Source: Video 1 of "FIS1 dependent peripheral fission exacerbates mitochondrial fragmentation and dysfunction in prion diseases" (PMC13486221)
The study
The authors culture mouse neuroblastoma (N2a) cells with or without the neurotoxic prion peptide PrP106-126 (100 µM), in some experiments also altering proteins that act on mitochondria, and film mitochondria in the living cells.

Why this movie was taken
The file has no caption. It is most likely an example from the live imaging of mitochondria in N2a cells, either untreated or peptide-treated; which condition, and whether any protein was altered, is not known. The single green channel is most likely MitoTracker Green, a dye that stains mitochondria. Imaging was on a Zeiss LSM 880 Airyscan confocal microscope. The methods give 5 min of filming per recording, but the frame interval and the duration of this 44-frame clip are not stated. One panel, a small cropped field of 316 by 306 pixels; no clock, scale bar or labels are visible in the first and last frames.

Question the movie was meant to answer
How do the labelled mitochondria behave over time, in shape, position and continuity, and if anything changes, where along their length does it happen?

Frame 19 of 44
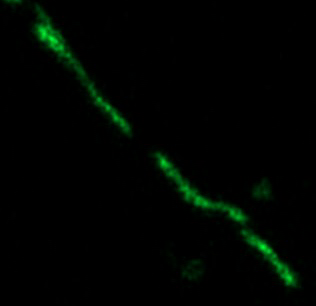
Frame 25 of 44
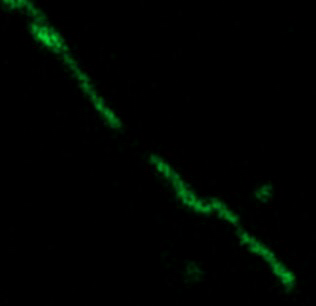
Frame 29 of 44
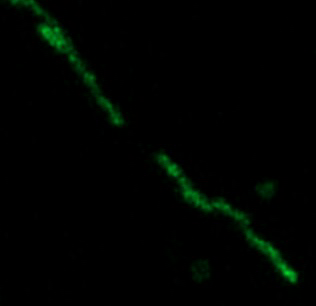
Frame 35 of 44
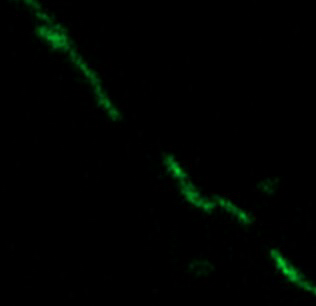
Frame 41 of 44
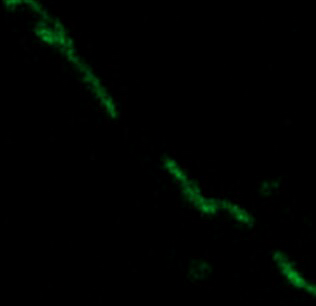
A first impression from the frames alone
Within a few frames of dividing, the daughter's opposite end appears to send a thin tubule to a new partner. Seen: no strand crosses the gap between the broad end and the neighbour in frames 12-16. A nub then appears on the shoulder of the broad end, lengthens over about frames 18-20, meets the neighbour by about frame 21 and stays continuous to the end. Known: kinesin can draw thin tubules from mitochondria in other cells, and these can fuse with partners. Inference: losing one partner at midzone and gaining another at the far end would be a rapid partner exchange, with the two possibly linked by released tension or freed membrane. One example cannot separate linkage from coincidence, and a separate thin mitochondrion sliding over the bulb is possible.

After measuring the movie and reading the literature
Dividing mitochondrion's far end gains a strand
In one untreated mouse nerve-like cell, the swollen far end of a mitochondrion that was being cut in its middle gained a thin strand across a gap within about three frames, but what the strand finally joins lies outside the picture and a link to the cut is untested.

First the limits: this is one event. A strand appears at 1 of 3 assessable far ends (1 of 2 movies), and fusion, membrane continuity, motor pulling and a causal link to division cannot be tested with one dye in one plane.

The movie is the untreated example of midzone division in Fig 1C. A long mitochondrion runs diagonally; its upper-left tip faces another cut off by the picture edge. The first reader said that after division the upper daughter's far end sent a thin tubule to a new partner.

The strand is real. In frames 11-17 the space between swollen end and neighbour is near background; over frames 18-23 it fills to 11, 15, 31, 49, 66 and 80 grey levels, as a front that is bright at the bulb first and level by frame 21. The same measure detects the midzone break. Bleaching is smooth, without saturation or splice then.

Two parts of the story change. First, the order. In frames 1-7 the tip already abutted the neighbour's position; it backed off in frames 8-12 and thickened from frame 11, 5-6 frames before the midzone gap at 16-17. The shoulder nub rises from frames 13-15, before the gap is complete. Second, the partner. The strand reaches the neighbour's edge near frame 21, but in frames 31-37 the neighbour mostly fades while the strand leaves the picture alone, and at frame 39 a dip separates them. The final partner is off-field.

Where the strand comes from is not settled. The front's direction favours material drawn or unfolded from the same end. Total signal holds at 0.98-1.05 of its bleach trend while bulb plus rod reads 0.89-0.98, but other time windows wander as much (0.96-1.08 and 0.90-1.10), so the test cannot exclude a thin mitochondrion that lay over the bulb and slid outward. From frame 26 the two run as separate tracks.

Two other far ends count against a general link. The sister daughter parts from the end rod at frame 33 and sends no strand in the twelve frames left. Video 2's bulb makes blunt lobes only, though no neighbour is in view.

The paper marks only the midzone gap; the strand is visible but unmarked in the last Control panel, and no other figure shows it. Thin tubules drawn from mitochondria are known (PMC7478960), and fission then fusion is the commonest event pair in HeLa and MEF cells, about as often as in simulations (PMC3359327). What remains is one example of known behaviour.

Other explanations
1. A separate thin mitochondrion slides along or over the bulb (about 33%). For: two tracks with a dark space between them from about frame 26; the strand leaves the field as its own line; one plane only; mass balance cannot exclude it. Against: the front begins at the bulb, not at the neighbour. A thin object hidden over the bulb and sliding outward fits all the data.
2. Focus change reveals a strand already present (about 12%). For: the neighbour dims in frames 15-19 and again in 31-37. Against: the gap reads near background for seven frames and fills as a moving front while the bulb stays bright.
3. Division causes the outgrowth through released tension or membrane (about 5%). For: closeness in time, one event. Against: tip release and nub precede the complete gap; the sister's far end and Video 2's bulb (2 of 3 far ends) make no strand.
4. Fusion with a new partner: not testable; the tip had already touched that position, and the final partner is off-field.

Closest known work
PMC7478960 (opened, passages) is nearest: KIF5B-driven dynamic tubulation, thin tubules rapidly extended and retracted and then fusing to form the network; its text says fission, tubulation and fusion may act in turn. Same: a thin tubule from a mitochondrion. Differs: other cells, motor identified, not tied to the far end of a dividing mitochondrion. It cites Wang 2015 Cell Res, which I did not open.
PMC3359327 (opened, passages): sequential events in HeLa and MEF cells; fission followed by fusion is the commonest pair (0.41 in HeLa; simulations 0.47), with examples within 15-60 s. Same: division followed quickly by joining. Differs: no strand or opposite-end analysis in the passages read.
PMC10052876 (opened, passages): SLC25A46 at tips, branches and fission/fusion sites; related only.
PMC4798454 and PMC9725753: seen in search, not opened.
Left as new: only one untreated N2a example in which a far end parts from its neighbour and gains a strand while the middle divides.

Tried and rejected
'New partner': not supported; the tip touched that position in frames 1-7 and the later strand leaves the field beside the neighbour. 'After division': rejected as a strict order; nub at frames 13-15, complete gap at 17. Normalising the upper piece to the middle piece: too noisy (ratio 1.03-1.35). Mass balance by bleach trend: direction fits redistribution but placebo windows vary as much, so it is not used as proof. The difference U-B peaks at 0.081 for the window ending at frame 17, but it is only the strand strip itself and says nothing about source. Strand at other far ends: absent in 2 of 3. Bleaching, saturation, splicing and repeated frames rejected as causes.

